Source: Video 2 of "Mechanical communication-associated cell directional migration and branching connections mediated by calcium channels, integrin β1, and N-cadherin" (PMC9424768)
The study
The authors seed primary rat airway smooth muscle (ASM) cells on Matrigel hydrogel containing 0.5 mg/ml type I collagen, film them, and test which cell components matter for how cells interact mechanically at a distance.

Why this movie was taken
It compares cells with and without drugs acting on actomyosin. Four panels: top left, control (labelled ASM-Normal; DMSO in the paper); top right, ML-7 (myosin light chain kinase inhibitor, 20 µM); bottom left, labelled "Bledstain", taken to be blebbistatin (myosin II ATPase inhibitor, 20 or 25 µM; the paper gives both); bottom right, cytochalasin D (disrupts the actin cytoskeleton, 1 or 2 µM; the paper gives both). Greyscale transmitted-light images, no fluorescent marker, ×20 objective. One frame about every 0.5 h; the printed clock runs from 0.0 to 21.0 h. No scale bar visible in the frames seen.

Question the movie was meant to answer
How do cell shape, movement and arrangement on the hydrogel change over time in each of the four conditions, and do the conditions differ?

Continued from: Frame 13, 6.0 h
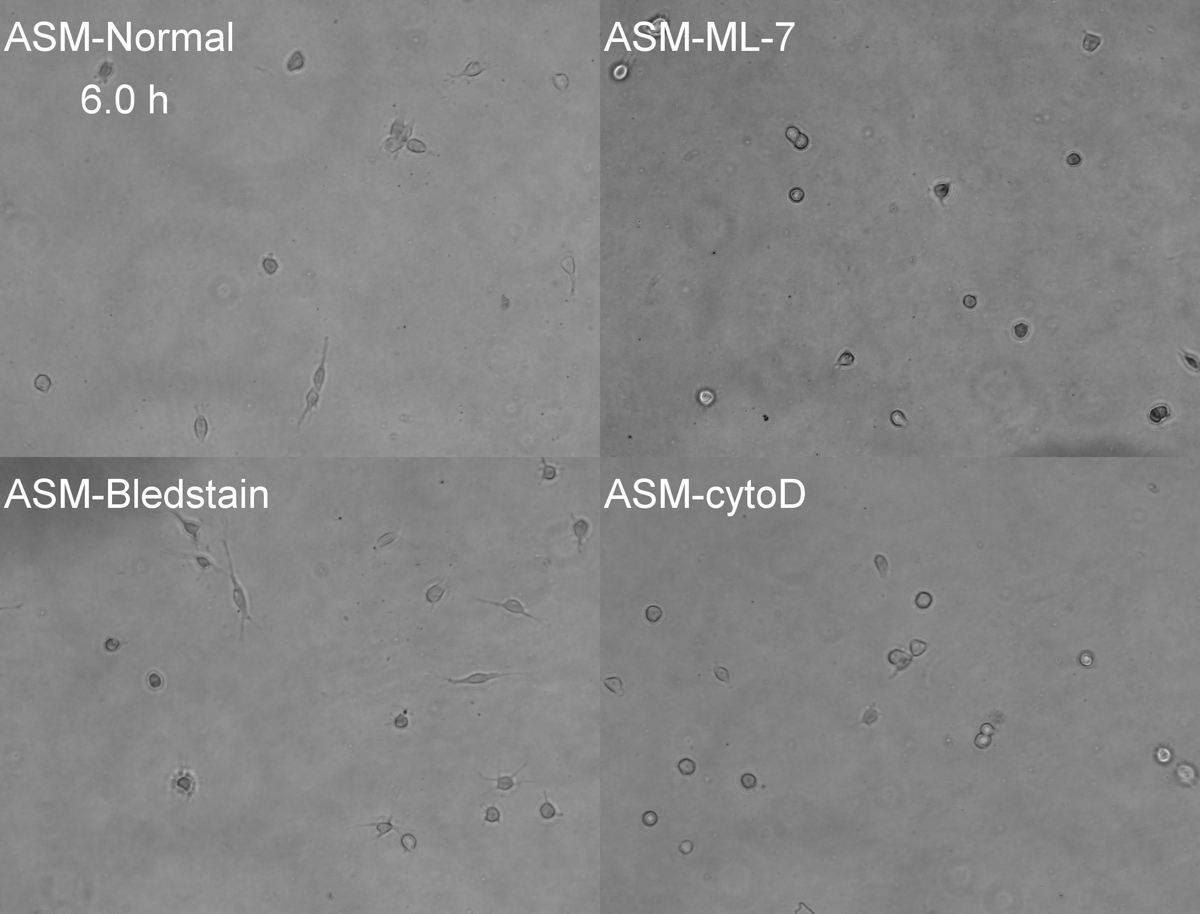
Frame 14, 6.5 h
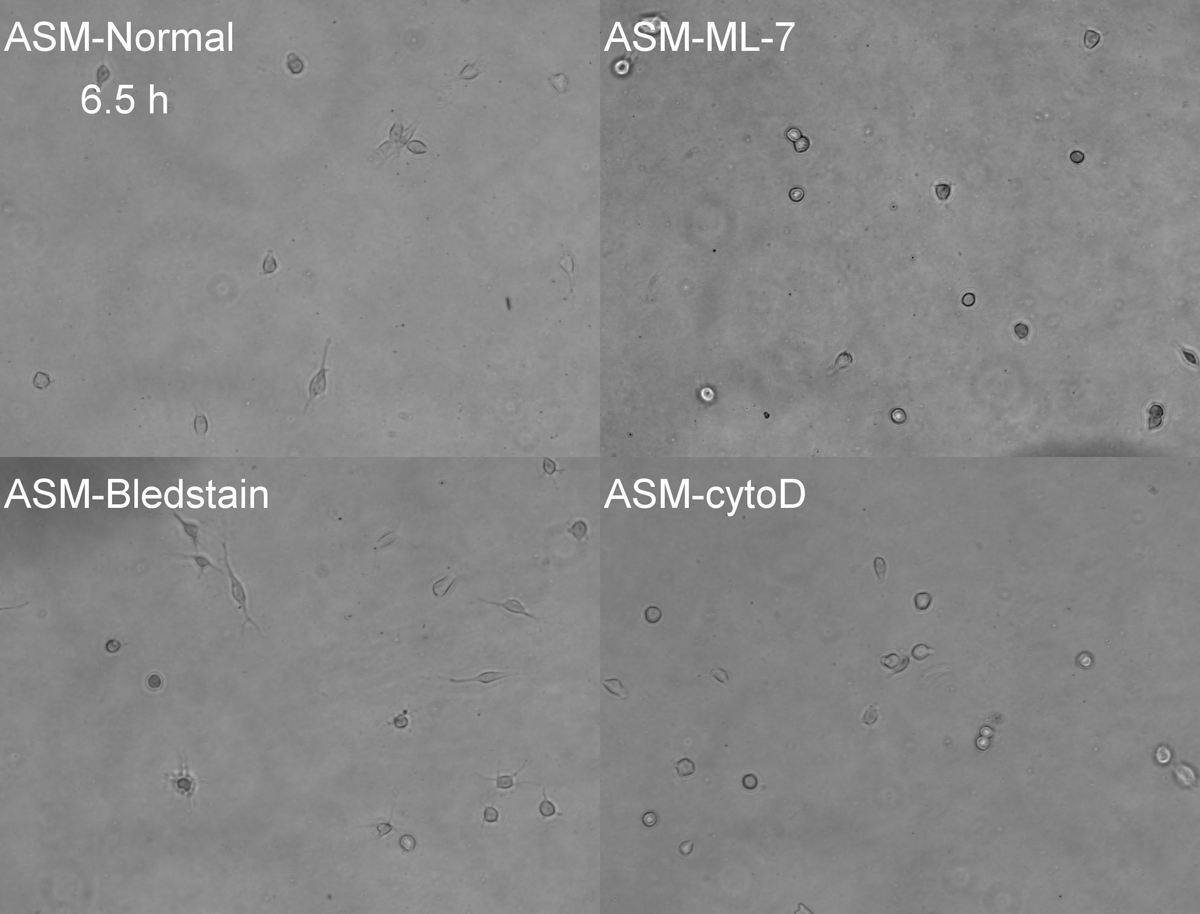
Control cells keep pulling together after contact: the end-to-end pair now looks like one spindle body with a long process at one end and a shorter one at the other. The bodies have probably slid over or against each other under actomyosin tension; fusion is unlikely, and a single cell with a transient bulge at 6.0 h would weaken my chain reading. The small group instead fans thin processes outward while staying joined, and a solitary rounded cell tapers to a point.

ML-7 cells still remodel without spreading. The tight clump opens into two stacked lobes, so its cells can shift while attached. One cell lengthens its tail, but another rounds up and the triangular cell blunts, suggesting adhesions rarely hold.

Under blebbistatin, established processes largely persist, one cell elongates into a tapered shape, and a branched cell's process now appears to reach the long spindle. Cytochalasin D cells show only small shape changes: one rounded cell turns angular, with little travel.

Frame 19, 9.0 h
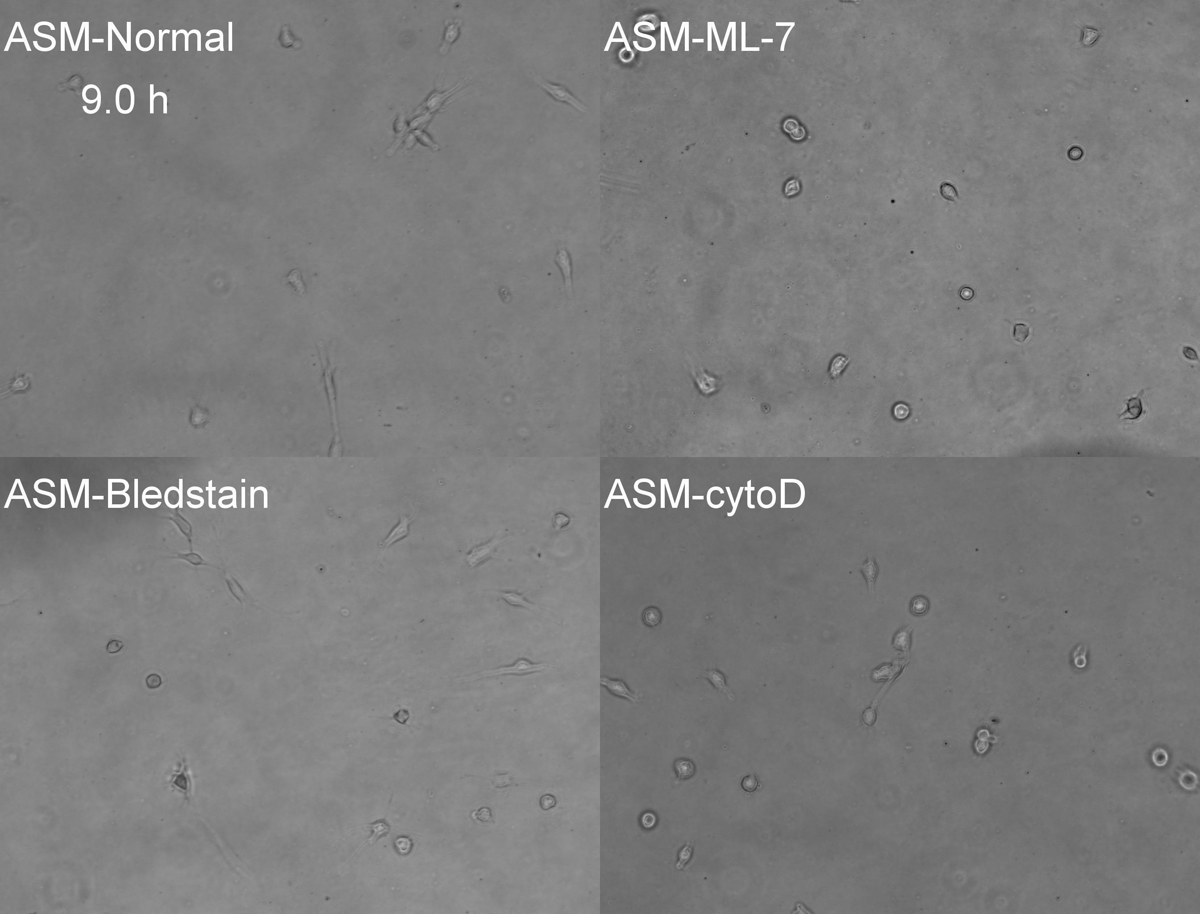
Control cells are recruiting neighbours into their group, and both sides reach out. A group member stretches about three cell diameters toward a solitary cell that already points a process the opposite way; they nearly meet at 7.0 h and are joined by 8.0 h, making a longer elongated cluster, while another cell tapers toward it. Directed traction, perhaps guided by strained matrix, would explain this, but direct probing, chance or diffusible cues could too. The former end-to-end spindle becomes very slender in place and sends a long process to the field edge, where it meets another body by 8.5 h; whether the spindle is one cell or two stays unclear.

Under blebbistatin, the protrusive state is reversible. The long spindle keeps its body in place but abruptly loses its long rear process by 8.5 h, and the multipolar cell loses its processes. Meanwhile the isolated spindle travels along its axis and two others elongate, so inhibited myosin II still permits polarity and movement.

Under cytochalasin D, a member of the original clump sends a thin strand about three cell diameters long to the once-tailed cell, tying four cells into a chain by 9.0 h, and several others taper. This weakens my view of limited protrusion: residual or recovering actin assembly is probably enough. ML-7 cells travel little; the clump re-tightens, the tailed cell becomes oval, and two cells put out short points.

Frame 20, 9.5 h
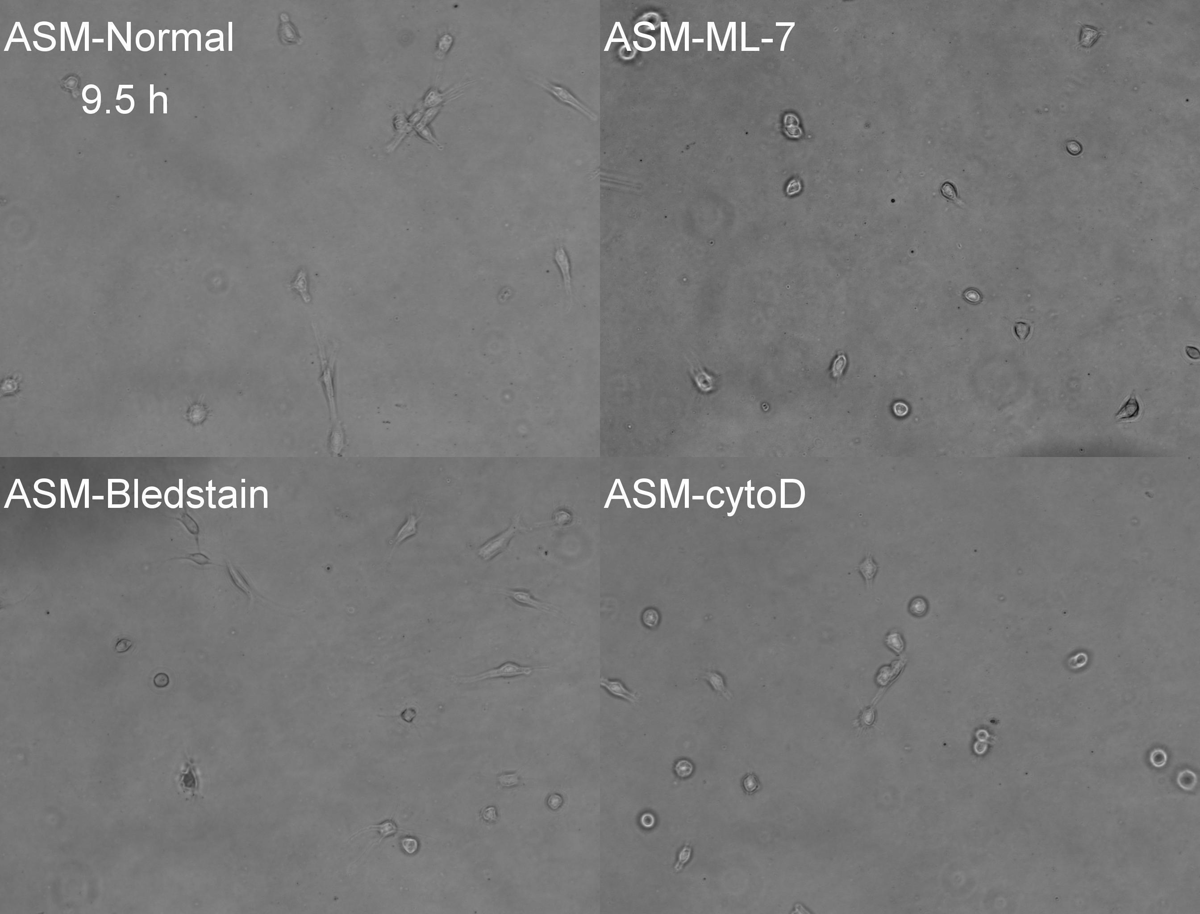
Control cells appear to be extending a chain end to end. The rounded body that met the slender spindle's lower end at the field edge comes further into view. It lies at least four cell diameters from where the earlier pair overlapped, so it is probably a separate cell and does not settle whether the spindle is one cell or two. The spindle's upper process points at the solitary cell above, which has itself elongated on nearly the same axis. Strained matrix could guide both, but a fine process probing directly, or chance, remains possible. The oval cell near the larger group has moved slightly closer, while the group holds together.

Under blebbistatin, one tapered cell lengthens into a spindle whose thin process now reaches, or nearly reaches, a rounded neighbour, so extension toward another cell does not seem to need full myosin II activity.

Under cytochalasin D, the chain and its strand persist, but the upper tailed cell loses most of its tail and a two-lobed cell compacts, consistent with poorly sustained protrusion. ML-7 cells only reshape: one draws out a short tail, two rounded cells become oval, and none clearly join.

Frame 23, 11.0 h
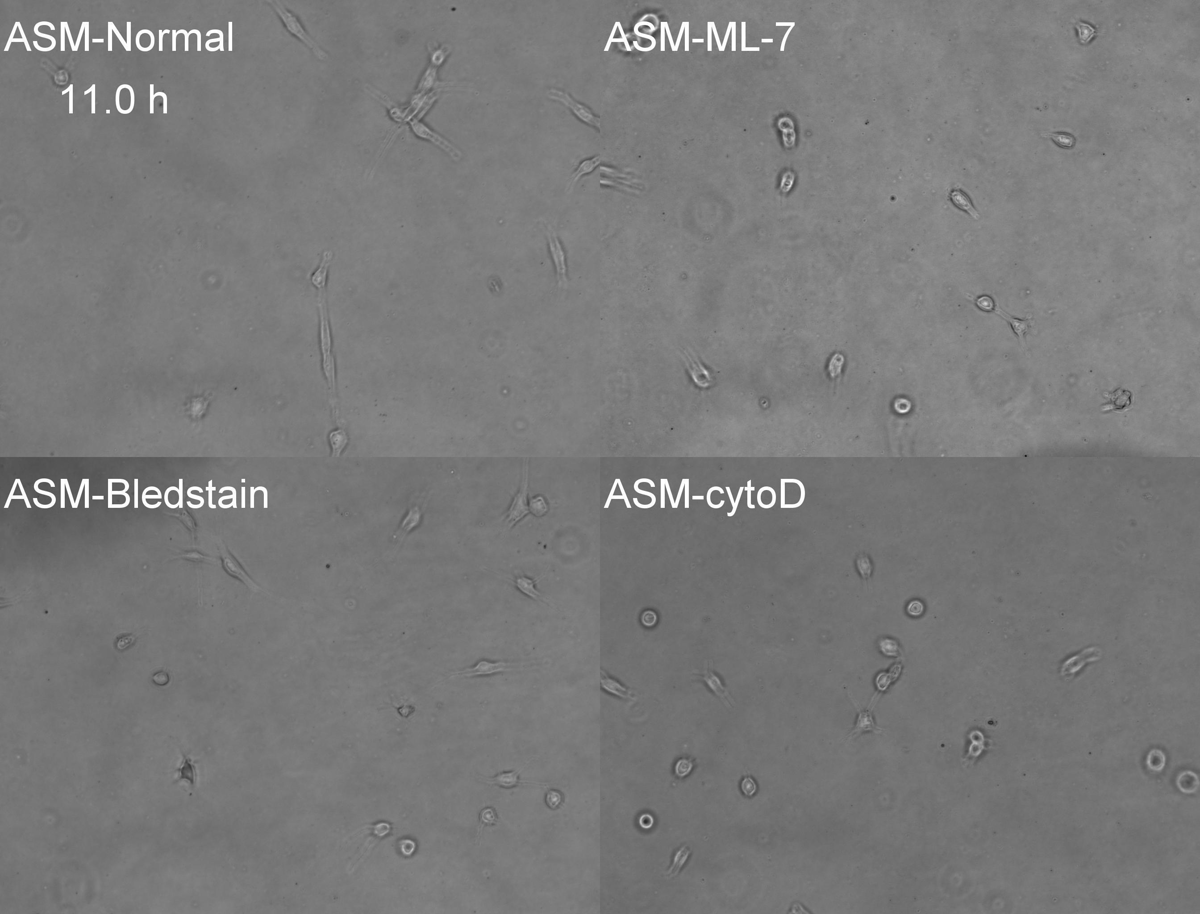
Cells in all four conditions are becoming polarised, and contacts form even under drug. In control, the aligned spindle and the cell above it are joined by 10.0 h, making a continuous end-to-end chain. Overlapping processes, then actomyosin tension holding the cells taut, would explain this; matrix guidance remains possible. The larger group takes in the oval cell beside it by 10.5 h while a member stretches outward, giving a branched array.

ML-7 now weakens my picture of cells that only reshape: the tailed cell becomes a short spindle, and an oval cell approaches its triangular neighbour until a thin process bridges them by 11.0 h. Slow attachment, incomplete inhibition or fading drug are possible; the gap was short.

Under blebbistatin, the rounded cell contacted by a spindle moves against it while the spindle swings round, so residual or myosin-independent pulling may suffice. Another cell grows long processes. Under cytochalasin D, one cell or pair elongates and the chain's lower cell becomes angular, but most cells hardly travel.

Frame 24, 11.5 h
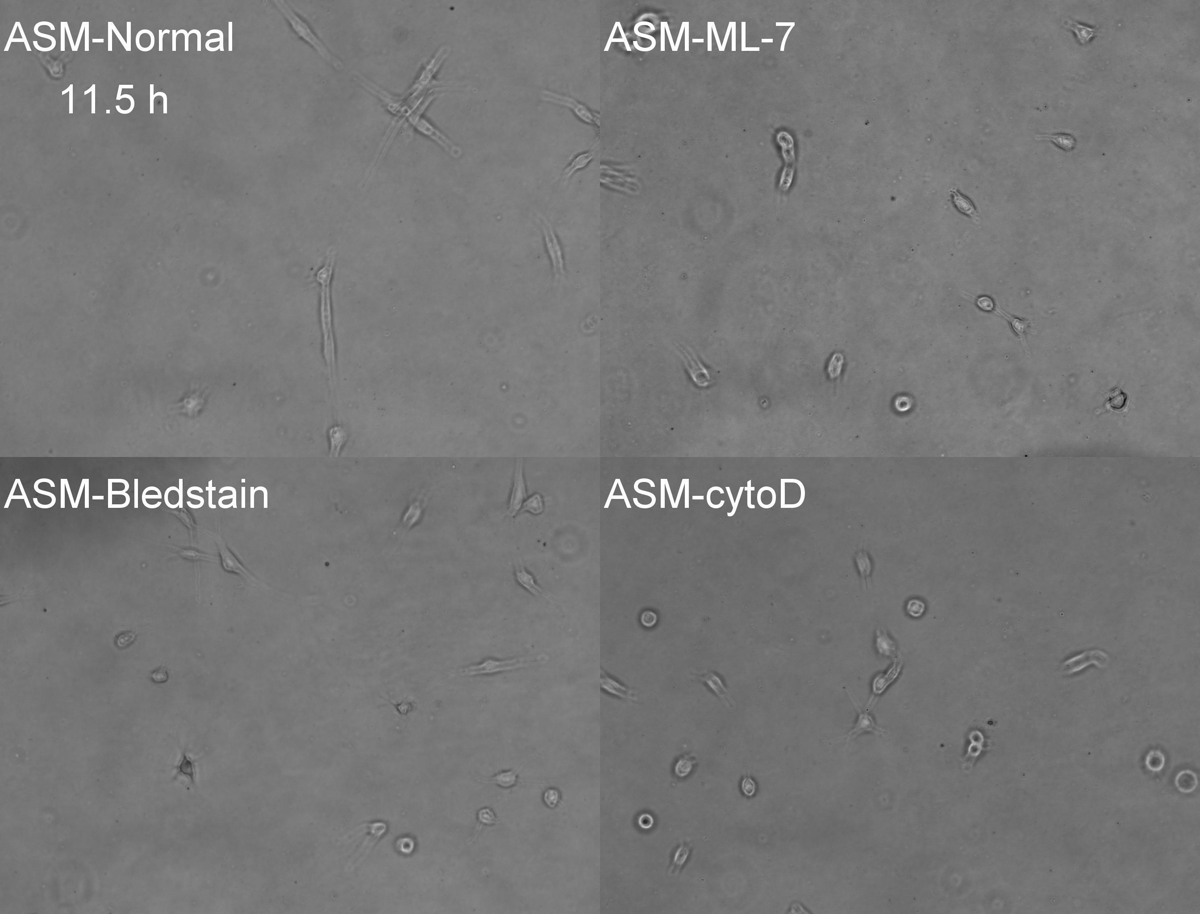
Control cells are now linking across a longer gap. The spindle beyond the branched group stretches toward it, and within half an hour its thin process reaches, or nearly reaches, the group's edge while its body stays farther out. Actin-driven extension, stabilised by adhesion and tension, would explain this. Its prior alignment with the group fits guidance by strained matrix, but fine processes too thin to see, or chance, could also produce it. The end-to-end chain holds.

ML-7 cells also join: the two-lobed clump and the oval cell below it elongate toward each other and meet as a three-body chain. The bridged pair keeps its process without drawing closer, so contact persists without visible shortening, as reduced contractility would predict. One tailed cell lengthens its tail.

Under blebbistatin, the cell touching the spindle flattens into a triangle, while one oval cell loses its point. Under cytochalasin D, the chain's rounded upper cell tapers and appears to meet the next, so short-range contact survives actin disruption.

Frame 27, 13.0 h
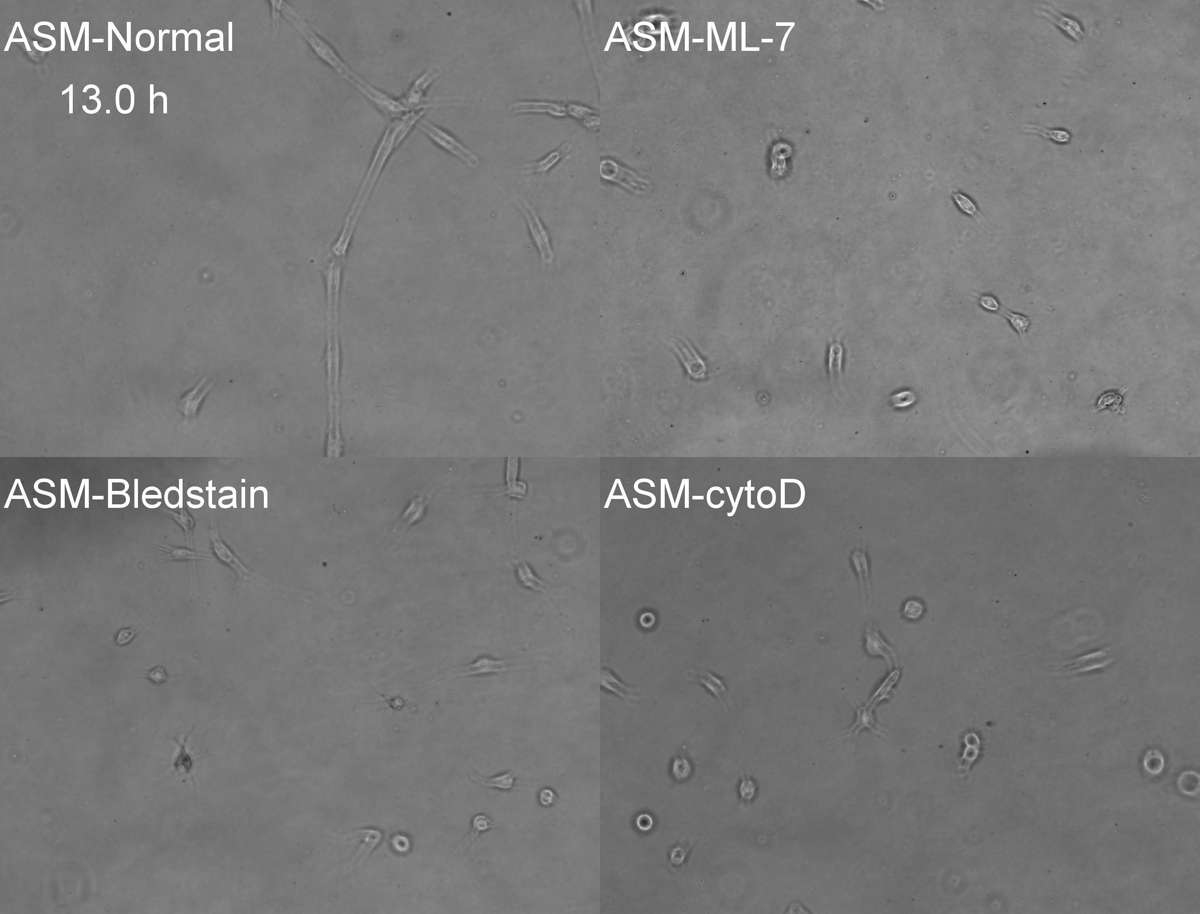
Control cells have now joined two separate assemblies into one network, the clearest longer-range connection so far. Facing processes from the branched group and the chain's upper end lengthen on both sides, so the gap between their tips shrinks from four or five cell diameters at 11.5 h to two or three at 12.0 h. It closes by 12.5 h, and by 13.0 h the link is thick and nearly straight. Matrix strained by traction could have guided this mutual approach, though direct probing by fine processes is possible. Actomyosin tension probably straightens the link. The outer spindle's contact thins at 12.5 h, then thickens again.

Under ML-7, the three-body chain collapses into a compact clump, so some contractility or adhesion-driven compaction remains; other cells mainly lengthen short tails. Under blebbistatin, the triangular cell rounds and shifts end to end with its neighbour, while the long spindle shortens. Cytochalasin D cells tighten their short chain, but isolated cells barely travel, and no drugged field builds a comparable network.

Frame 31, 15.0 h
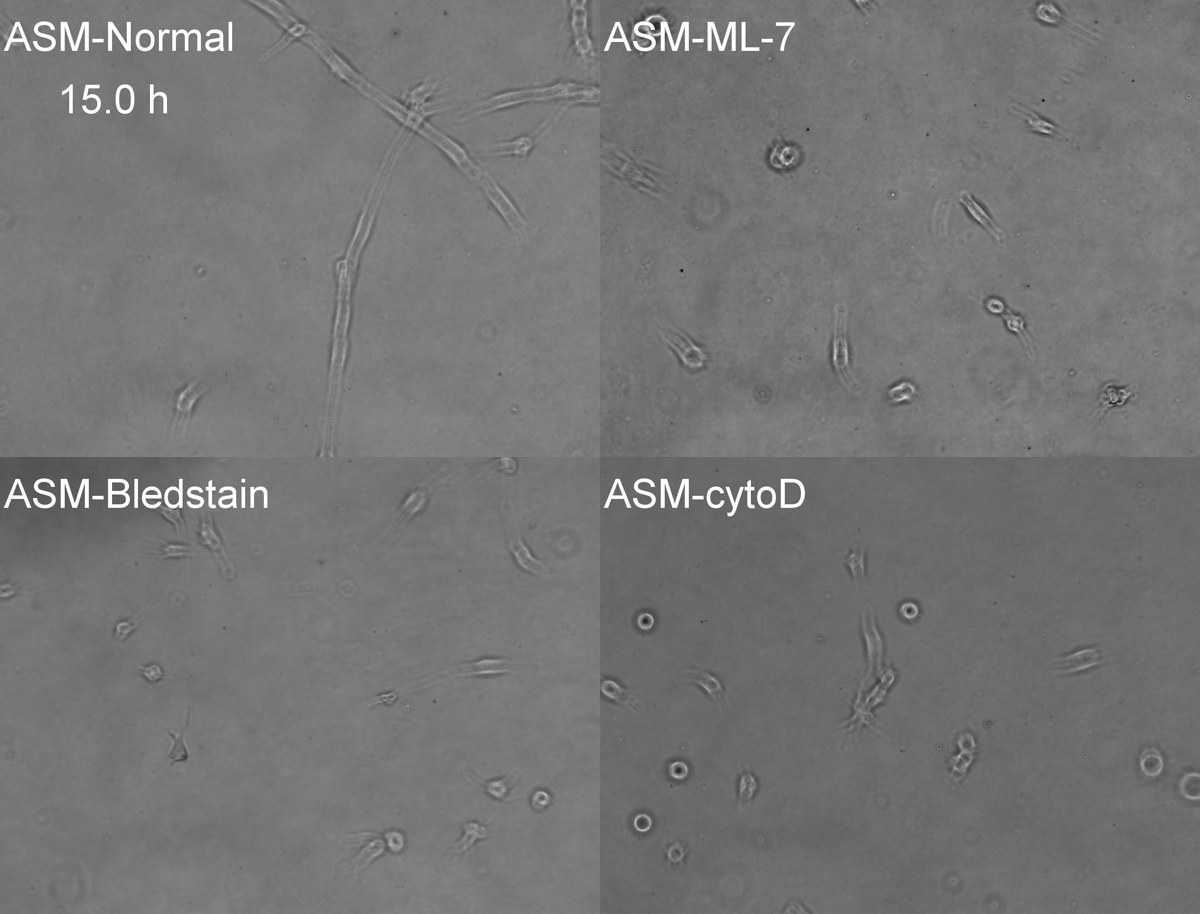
Control cells are consolidating their network into longer cords and still recruiting from the side. The outer spindle comes into line with the arm on the far side of the junction. By about 14.0 h, a formerly separate spindle beyond that arm has swung in and joined its tip end to end. Actomyosin tension probably straightens this cord, while the older link down to the chain thins near the junction, perhaps as cells redistribute or the link is stretched. The cells on the flank elongate toward the junction, consistent with matrix guidance, although unseen processes could also guide them.

Under ML-7, two isolated cells lengthen into short spindles, and the bridged pair, whose link had held its length, now draws together; inhibition may be partial or fading. The clump stays rounded.

Under blebbistatin, the long spindle extends a thin process across several cell diameters until it nearly meets a small spiky cell, and another pair tightens. Under cytochalasin D, the chain's upper cell elongates, but an oval cell rounds and isolated cells hardly travel. Polarity and pulling between neighbours thus persist under drug, without network assembly.

